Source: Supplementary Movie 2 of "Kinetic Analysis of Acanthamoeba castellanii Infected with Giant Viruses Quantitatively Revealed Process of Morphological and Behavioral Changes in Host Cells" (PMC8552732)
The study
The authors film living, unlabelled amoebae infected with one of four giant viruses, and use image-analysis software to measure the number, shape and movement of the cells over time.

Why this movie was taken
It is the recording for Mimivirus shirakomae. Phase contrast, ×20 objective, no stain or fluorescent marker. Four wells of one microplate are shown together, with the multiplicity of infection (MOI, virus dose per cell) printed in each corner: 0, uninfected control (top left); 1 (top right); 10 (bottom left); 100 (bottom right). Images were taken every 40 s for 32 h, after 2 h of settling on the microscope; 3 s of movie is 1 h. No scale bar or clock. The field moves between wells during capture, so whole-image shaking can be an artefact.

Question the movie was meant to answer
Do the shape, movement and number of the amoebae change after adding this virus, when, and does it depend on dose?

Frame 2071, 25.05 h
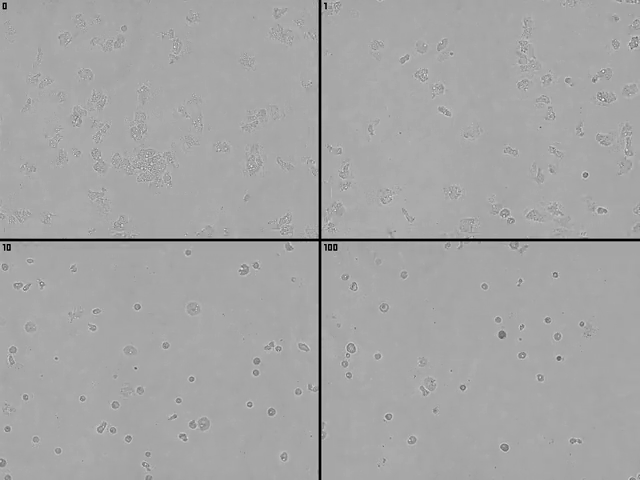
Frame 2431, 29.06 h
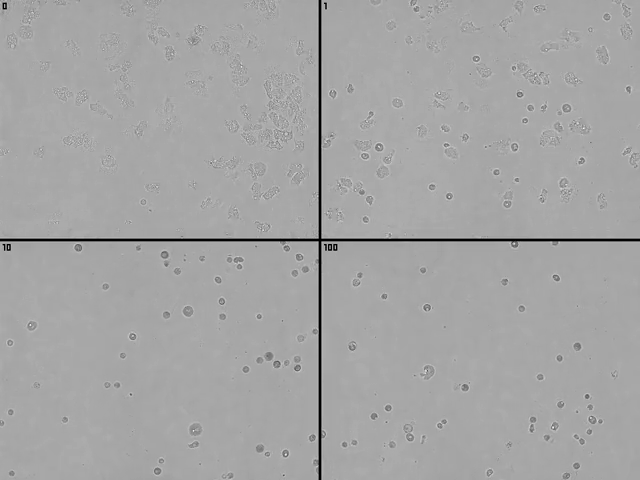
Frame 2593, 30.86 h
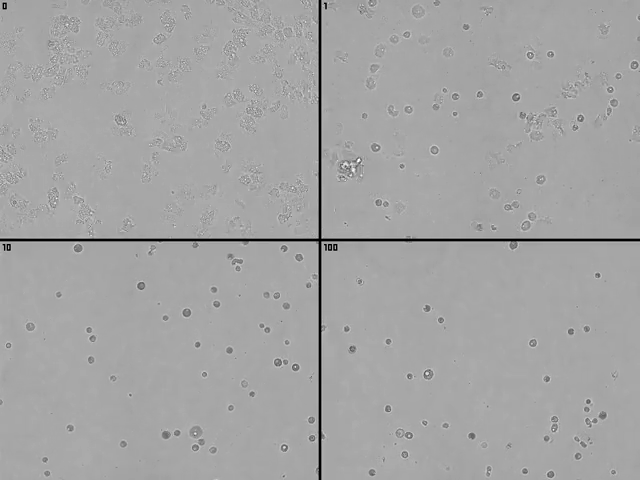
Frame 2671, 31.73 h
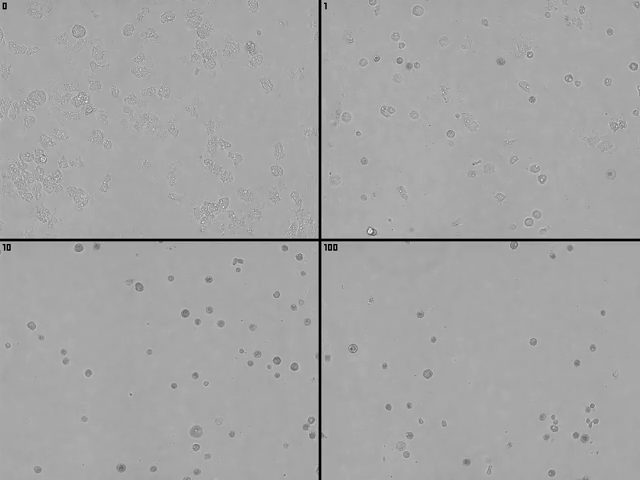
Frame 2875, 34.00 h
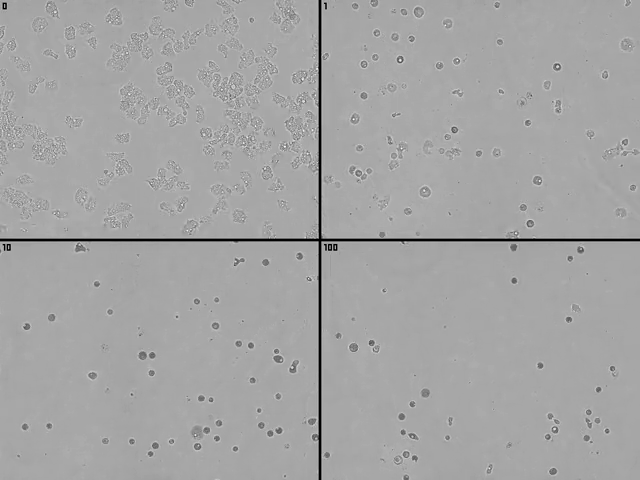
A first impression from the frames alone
Surviving trophozoites at MOI 1 pile into refractile mounds and then disperse while their neighbours round up. Frames: crawling amoebae gather into compact, phase-bright, apparently stacked mounds (29.42, 30.34 and 30.86 h), then flatten, loosen and separate within minutes to tens of minutes. The control is more crowded but its groups stay flat and pale, so crowding alone does not explain the stacking. The mounds appear during the few hours when most cells in this well round up. Inference: cell-cell adhesion may rise briefly as cell-substrate grip fails, or survivors may be drawn to something released by a dying cell. Other giant viruses are known to make host amoebae bunch. A reversible form late in a low-dose mimivirus infection is not explained by the background.

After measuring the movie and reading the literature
Amoebae briefly pile up, with or without virus
In one lightly infected well, crawling amoebae twice heaped into bright piles that loosened again within about 20 to 50 minutes; two of four uninfected wells made equally bright piles, but only when crowded, so virus is not required, though whether it helps is untested.

The needed tests of cause cannot be run here: the movie has no stain, no adhesion assay, no depth and only one M. shirakomae MOI 1 field. One test that could be run, matching for density, went against a simple crowding account.

The mounds are real: 2 episodes in 1 well, not three. A group of crawling trophozoites enters at the lower border about 29.1 h, tightens into a bright heap and has loosened by frame 2471. Another gathers at the left, heaps at 30.6 h, is brightest at 30.8 h, travels tens of pixels and has spread by about 31.1 h. One nearby rounded cell stays within about 1.1 px, so the field is not shaking; a second was uninformative. No debris is visible. Layering is inferred.

The first reader argued that controls stay flat. True of this movie's control, and of Movie 4's by the detector. But 2 of 4 uninfected wells make equally bright temporary heaps, in 4 episodes, with peaks of 40 and 38 against 37 and 39. Virus is therefore not necessary. Nor is it sufficient: the other 11 infected wells show none above the cut.

What survives is a density difference. Control heaps lie mostly in near-confluent sheets; infected-well heaps have open floor around them. At whole-well cover 0.20-0.27 the counts are 4 of 183 frames against 0 of 441; matched for age and local cover, 4 of 60 against 0 of 143; among isolated compact patches, 4 of 178 against 0 of 1464, or 9 against 3 at a looser cut. The looser cuts also catch the Movie 3 control. All four infected frames come from two episodes, chosen after the fact, so these counts are a hint, not evidence of cause. Cohesion and attraction to lysate stay open.

The paper describes no mounds. It says control cells overlap partly after 26 h. Its plots average over 30 min or 1 h, and its images and anomaly plots omit mimivirus MOI 1. Fig 8 does place the mounds in this well's decline. The nearest known result is tupanvirus bunching, lasting and involving most cells, with APMV as the non-bunching control; hokutovirus bunches dissolve over hours into rounded cells. Uninfected aggregation is known on contact lenses.

Best reading: transient piling of motile amoebae, about 60%; roughly one in five that late infection lowers the density at which it happens. Replicate MOI 1 fields with density- and age-matched controls would decide.

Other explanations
1. Infection-related transient cohesion (a weak 'bunch'), about 20%. For: all density-, age- and patch-matched counts above; timing during the well's decline. Against: 2 episodes in 1 of 4 MOI 1 wells, 0 in MOI 10 and 100 of the same virus; cells crawl away; APMV is the non-bunching control in print. Adhesion not tested.
2. Attraction to, or scavenging of, a dying cell or lysate, about 14%. For: rounded cells at mound edges; would explain low density. Against: the mound moves tens of pixels and leaves nothing visible. Lysate is invisible without stain: untested.
3. Sweeping by flow or stage shake, about 4%. For: the field is moved between wells. Against: one rounded cell stays within about 1.1 px while the mound travels; a second was uninformative.
4. Focus, compression or display artefact, about 1%: local, several frames long, recognisable cells enter and leave.
5. Debris core, about 1%: none seen; the real debris in the Movie 3 control is dark and obvious, and was masked.

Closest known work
Nearest: PMC6336878 (passages opened), tupanvirus bunches of infected and uninfected A. castellanii; early bunches re-form within 30 min of disruption; mannose inhibits. Differs: large, lasting, nearly all cells clustered at 16 h; APMV stated not to bunch.
PMC6988830 (opened): hokutovirus bunches at 24 h dissolve by 36 h. Differs: hours long, ends in rounding.
PMC7966940 (opened): Marseilleviridae lineage B bunches inhibited by galactose, not mannose.
PMC9806144 (opened): uninfected Acanthamoeba, including ATCC 30010, aggregates on some contact lenses, not without a lens.
PMC11285858 (opened): grape bunches exclusive to tupanvirus among those tested.
Left as new: only that short, mobile, reversible piles (2 episodes) occurred in one sparse M. shirakomae MOI 1 field, plus 4 episodes in two crowded uninfected wells. I found no print description of either, in six searches' results examined by title and opening.

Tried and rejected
A check (slow scan) returned nothing. Box standard deviation missed the visible mounds, so it was dropped: by that measure the infected well does not stand out. Bright fraction >15 found mounds but also sheets, single cells and debris. The strong-bright count with debris masked found the visible mounds and was used. Pandora MOI 100, frames 561-651, is an out-of-focus drifting object. Early bright objects in Mimi control (7-8 h) and MOI 1 (2 h) are single large cells or small contacts. Age- AND whole-well-density matching is not possible: only 5 control frames qualify, so local cover was matched instead. Whole-field shift from a second rounded cell was uninformative. Cells in mounds were not tracked.

